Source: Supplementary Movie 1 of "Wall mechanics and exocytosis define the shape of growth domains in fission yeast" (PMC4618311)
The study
The authors combine live imaging of fission yeast (Schizosaccharomyces pombe), a rod-shaped walled cell, with mechanical modelling to ask how the growing cell ends get their shape. Each cell has an "old end" (OE), inherited from its mother, and a "new end" (NE), made where the mother cell divided.

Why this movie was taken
It belongs to the basic description of cell-end geometry. Outlines traced from movies of this kind were used to measure the curvature of each end over time. It is a bright-field (transmitted light) movie with no fluorescent marker; the cells are apparently wild type, with no drug treatment mentioned. Single panel, with one cell upright in the centre and part of a neighbour at lower left. Each frame is a maximum intensity projection of a 5.4 µm z-stack (planes 0.2 µm apart), taken every 2 min for 180 min, with the time printed at lower right. Scale bar 5 µm. Neither the caption nor a label says which end of this cell is the OE and which the NE.

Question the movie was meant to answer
Does the shape of each cell end change during interphase, and if so, how and when?

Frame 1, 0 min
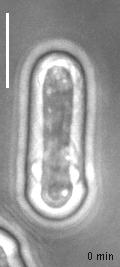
This fission yeast cell is a rod of cytoplasm held under turgor pressure by an elastic, glucan-rich wall. In *S. pombe* generally, the sides do not widen. Polarity proteins, including active Cdc42, together with actin cables direct secretion and wall synthesis to the ends, where turgor stretches the wall as new material is added. After division the OE normally resumes growth first, and the NE, formed from the septum, joins in later. The movie asks whether each end keeps its shape through this cycle or is remodelled, by turgor, by growth or by both.

The cell is now apparently in interphase: it is about 11 µm long and just under 4 µm wide, between typical birth and division lengths, and no septum crosses it. It may already have begun bipolar growth, but one frame cannot show which end is growing. The two ends differ. The upper end is a smooth dome continuous with the sides, whereas the lower end is a broader, flatter cap beyond a slightly wider shoulder. That shoulder is probably a division scar, where old side wall meets wall made at or after division. This would suit a lower NE, but scars can also persist near an OE, so its identity stays open. The paired bright spots just behind the shoulder could be part of the scar or granules lying against the wall.

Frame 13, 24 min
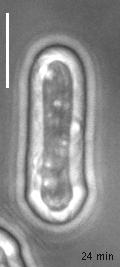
The cell is now growing at both ends, but very unequally. Judged against the shoulder, a landmark in the wall, the upper end gains about 0.5 µm (1.2-1.3 µm/h) and the lower end only 0.1-0.15 µm (about 0.4 µm/h). The cell body also slides slightly lengthwise, toward the lower end, so tip positions alone would overstate the lower end's growth. The sides keep their width, as expected if wall insertion and turgor-driven stretching are confined to the tips.

The upper end keeps nearly the same rounded profile as it advances, with a radius near 1.6 µm, so new wall is probably added and stretched in a steady pattern. The lower end is changing shape although it grows slowly: its flat cap becomes more curved at the pole (radius about 1.8 to 1.7 µm) and slightly narrower behind it. Growth there is probably focused on the centre of the cap, leaving the shoulder as inert older wall. A faster OE above and a younger NE below, near the start of its growth, would fit, but remains inferred.

The paired bright spots both move toward mid-cell and the left one fades, so they are probably mobile granules, perhaps lipid droplets. The persistent shoulder is the better scar candidate.

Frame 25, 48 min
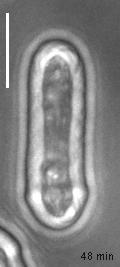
The cell is still in interphase, and the lower end is accelerating while the upper end keeps its pace. Against the shoulder, the upper end gains about 0.5 µm (1.2 µm/h) and the lower about 0.25-0.3 µm (0.65 µm/h, up from about 0.4), taking the cell to roughly 12.6 µm with no septum visible. Cdc42 activity and secretion at the lower end have probably strengthened. This resembles the delayed start of NE growth that *S. pombe* shows after division (PMC3475658), and suits an upper OE, though birth was not filmed.

The lower end is still being remodelled. The cap lengthens from about 2.0 to 2.3 µm beyond the shoulder and its pole sharpens from a radius near 1.7 to about 1.55 µm, so it is now at least as strongly curved as the upper end (about 1.6 µm). The flanks behind the pole also narrow, as expected if turgor stretches new wall near the pole and leaves the wide rim behind. The upper end keeps almost the same profile while growing about twice as fast, so growth alone does not force a shape change.

Bright granules at the upper end shift from the flank past the apex and disperse, probably as mobile droplets, without visibly bending the wall.

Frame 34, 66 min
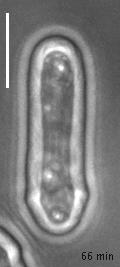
The cell is still in interphase and extending at both ends, reaching about 13.2 µm with no septum. Against the shoulder, the upper end gains about 0.35 µm in 18 min, unchanged at 1.2 µm/h, and the lower end about 0.27 µm. At roughly 0.9 µm/h the lower end is still the slower one, but the gap is closing, probably because its secretion is still strengthening.

The lower pole has stopped sharpening: its radius stays near 1.55 µm while the cap reaches about 2.55 µm beyond the unwidened shoulder. The flanks behind the pole still narrow and straighten, to about the width found at the same distance behind the upper pole (3.3 µm). Wall addition and turgor-driven stretching have therefore probably settled into a stable pattern at the pole, and the flanks change because newer, narrower wall is replacing the wide original cap there. The upper dome keeps its profile, as if its growth pattern were already steady.

Granules gather under both poles and then move inward without a lasting bulge, so they are unlikely to shape the wall. The brightness at both shoulders persists, in contrast, and fits a fixed scar or rim.

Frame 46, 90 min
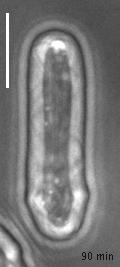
The cell is still in interphase, extending at both ends to about 14.0 µm. No septum is visible, although the cell is at a typical division length. Against the shoulder, the upper end gains about 0.5 µm, holding 1.2 µm/h, and the lower end about 0.3 µm (0.75 µm/h). The upper end therefore remains the faster one, and the small change in the lower end's rate is within what measurement error could give.

The lower end now largely keeps its shape while it grows. The cap projects about 2.8 µm beyond the shoulder on sloping flanks, but its pole radius stays near 1.6 µm and its width behind the pole barely changes (about 3.3 µm), close to the upper end. Its reshaping is thus mostly complete although growth continues, as if the pattern of wall addition near the pole had become steady. The pole has shifted about 0.15 µm off the cell axis, away from the neighbour. The upper dome keeps its shape. The broader bright rim is probably a focus effect, not wall thickening.

Granules collect and stay beneath the upper pole without visibly sharpening it, while others travel past the lower shoulders and along the cap flanks. They overlap the bright shoulders at times, so the lasting bend in the outline is the stronger evidence for a scar.

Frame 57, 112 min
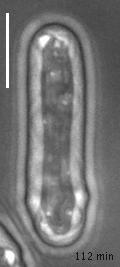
The cell is still in interphase, apparently, and keeps extending at both ends to about 14.8 µm. That is already around the typical division length, yet no septum has formed. In *S. pombe* generally, tip growth slows or stops around mitosis (PMC8221806); here the upper end gains about 0.5 µm in 22 min and the lower about 0.35 µm, both at or above their earlier rates, so secretion has probably not yet been redirected to mid-cell.

The lower end, like the upper, now advances as a dome of nearly constant shape. Its cap projects about 3.2 µm beyond the shoulder, its pole radius stays near 1.6 µm, and its width behind the pole (about 3.25 µm) almost matches the upper end's. Steady stretching of new wall near the pole is probably building a short extension in place of the original flat cap. The extension is slightly skewed: its pole now lies about 0.2 µm off the cell axis, with the flank away from the neighbour the steeper one.

Granules cluster and jostle inside one lower shoulder, then disperse, while those at the upper apex shift to its flank; neither visibly deforms the wall. Brightness at both bends remains once that cluster leaves, so the rim itself probably contributes, perhaps by refracting light.

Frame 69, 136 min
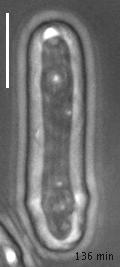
The cell abruptly stops most of its tip growth between about 122 and 128 min, probably as it enters or progresses through mitosis, when *S. pombe* generally shifts secretion away from the ends. Until then both ends still grow at about 1.1 µm/h; afterwards each falls below 0.3 µm/h. Upper and lower ends gain only about 0.25 µm each over the 24 min, nearly all of it early, and the cell reaches about 15.3 µm. The arrest of both ends together argues for a cell-wide switch and not a failure of one tip. No septum crosses the middle, and the nuclei cannot be staged here, so a brief lull in interphase growth remains possible.

The lower cap now projects about 3.45 µm beyond the shoulder and keeps its dome and its skew: its neighbour-facing flank slopes, while the other is steeper. Growth was probably centred slightly off-axis. The two cells' outlines stay more than 1 µm apart and only their halos overlap, so direct contact is unlikely to have hindered one flank. The upper dome keeps its shape.

Granules coalesce or pack beneath the upper apex, and another cluster moves down one lower flank and spreads out, without a lasting bulge at either end.

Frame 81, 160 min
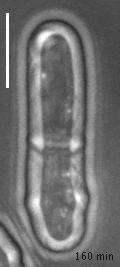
The cell has switched from tip growth to cytokinesis: a septum now crosses it, and the slowdown before 136 min was probably mitotic entry or progression rather than a lull. Paired marks appear at opposite side walls by about 148 min, and a line spans the cell by 150-152 min, then sharpens. In *S. pombe* generally, a contracting actomyosin ring guides glucan synthases to build the septum inward. Because these are projections, the line could be an incomplete annulus, so closure is uncertain. The septum lies slightly nearer the lower end, marking out future daughters of about 8.2 and 7.2 µm.

Both ends stay essentially still at about 15.4 µm total length, as expected if secretion has moved to the septum. Both also keep their profiles to within about 0.1 µm, including the lower cap's asymmetry, so turgor without growth does not strongly reshape them here. A slight broadening of the lower dome is too small to separate from a focus change.

The septum's bright edges resemble those at the lower shoulder, strengthening the idea that the shoulder marks an earlier division and that the lower cap is the NE, though this is not proof. Granules slide from the upper apex to its flank without changing the dome.

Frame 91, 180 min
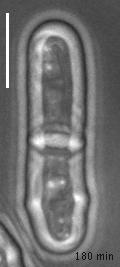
The cell is building up its septum rather than growing at its ends: the line of 160 min brightens steadily, stays about 0.5 µm wide until roughly 172 min, then broadens to about 0.7 µm as a well-defined band, while total length stays near 15.5 µm. In *S. pombe* generally, secondary septa are laid down on both faces of the primary septum and later become the daughters' new ends. That probably explains the broadening, although defocus or a slight tilt of the septum would exaggerate its thickness. The band looks like a complete partition, but projection still prevents proof of closure. The side walls remain continuous across it, so the daughters have not separated and no rounded NE has formed.

Both existing ends hold their profiles closely. Across the movie, the upper end advanced with a stable shape, while the lower end changed from a flat cap to a narrower dome early in interphase growth, then kept that dome as it lengthened.

Granules leave the lower shoulder and flank, yet both bends stay bright, supporting a fixed rim and, more tentatively, a lower NE.

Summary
Fission yeast shapes itself by balancing turgor against wall synthesis. In *S. pombe* generally, Cdc42-directed secretion adds wall at the ends, where turgor stretches it, while the sides keep their width. This cell was already in interphase at 0 min, about 11 µm long. It grew at both ends to about 14.8 µm by 112 min. Measured from the persistent shoulder, the upper end grew steadily at about 1.2-1.3 µm/h, while the lower end rose from about 0.4 to about 0.9 µm/h. The upper end advanced as a nearly constant dome. The lower cap extended from about 1.9 to 3.45 µm beyond the shoulder, turning from a flat, broad cap into a narrower dome. Growth at both ends fell sharply at about 122-128 min, probably as mitosis began or progressed. Marks appeared at the side walls by 148 min, a line crossed the cell by 150-152 min, and the septum had brightened and broadened by 180 min. The ends were then nearly static, as expected if secretion had moved to the division site. The daughters had not separated by the last frame.

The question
The movie answers this for one cell from partway through interphase. The ends behave differently. The upper one keeps its profile (pole radius about 1.6-1.7 µm) from 0 to 136 min while advancing about 2.5 µm. The lower one starts flatter (about 1.8 µm), sharpens to about 1.55 µm by 48-60 min, and its flanks narrow until about 90 min (compare 0, 24, 48 and 90 min). It then advances as a dome of nearly constant shape, close to the upper end's, until growth stops. Its reshaping therefore belongs to its first micrometre or so of growth and ends well before growth does, as if fresh wall replaces the flat cap until a steady pattern of addition and stretching is reached. The shoulder, the slower start and the early shape change all suggest that the lower end is the NE and the upper the OE, but birth was not filmed. The movie also misses how a new end first rounds after separation, which turgor drives in other cells (PMC8221806).

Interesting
1. The lower shoulder persists throughout, and its bright edges resemble those of the septum at 180 min. It could be a birth scar whose stiff or inactive wall leaves a lasting step; in a quantum-dot-labelled cell of the same study, label clears from the poles but stays on a similar shoulder. I am confident that it persists as the cap grows away from it, less so that it is a scar. Filming from birth with pulse-labelled wall would test this.

2. The lower cap grows asymmetrically, its pole shifting about 0.2 µm off-axis from about 60 to 112 min and its neighbour-facing flank sloping more. Its growth zone may be off-axis. The cell outlines stay more than 1 µm apart, so contact is unlikely, though influence through the medium is not excluded. I am fairly sure of the asymmetry and unsure of the cause. Imaging a Cdc42-activity reporter in isolated and neighbouring cells would test this.

3. The septum forms off-centre, giving future daughters of about 8.2 and 7.2 µm (160 and 180 min). In *S. pombe* generally, the nucleus positions the division ring, so unequal growth of the two ends may have outpaced nuclear centring. I am confident of the offset and unsure of the cause. A nuclear marker followed through interphase would test it.

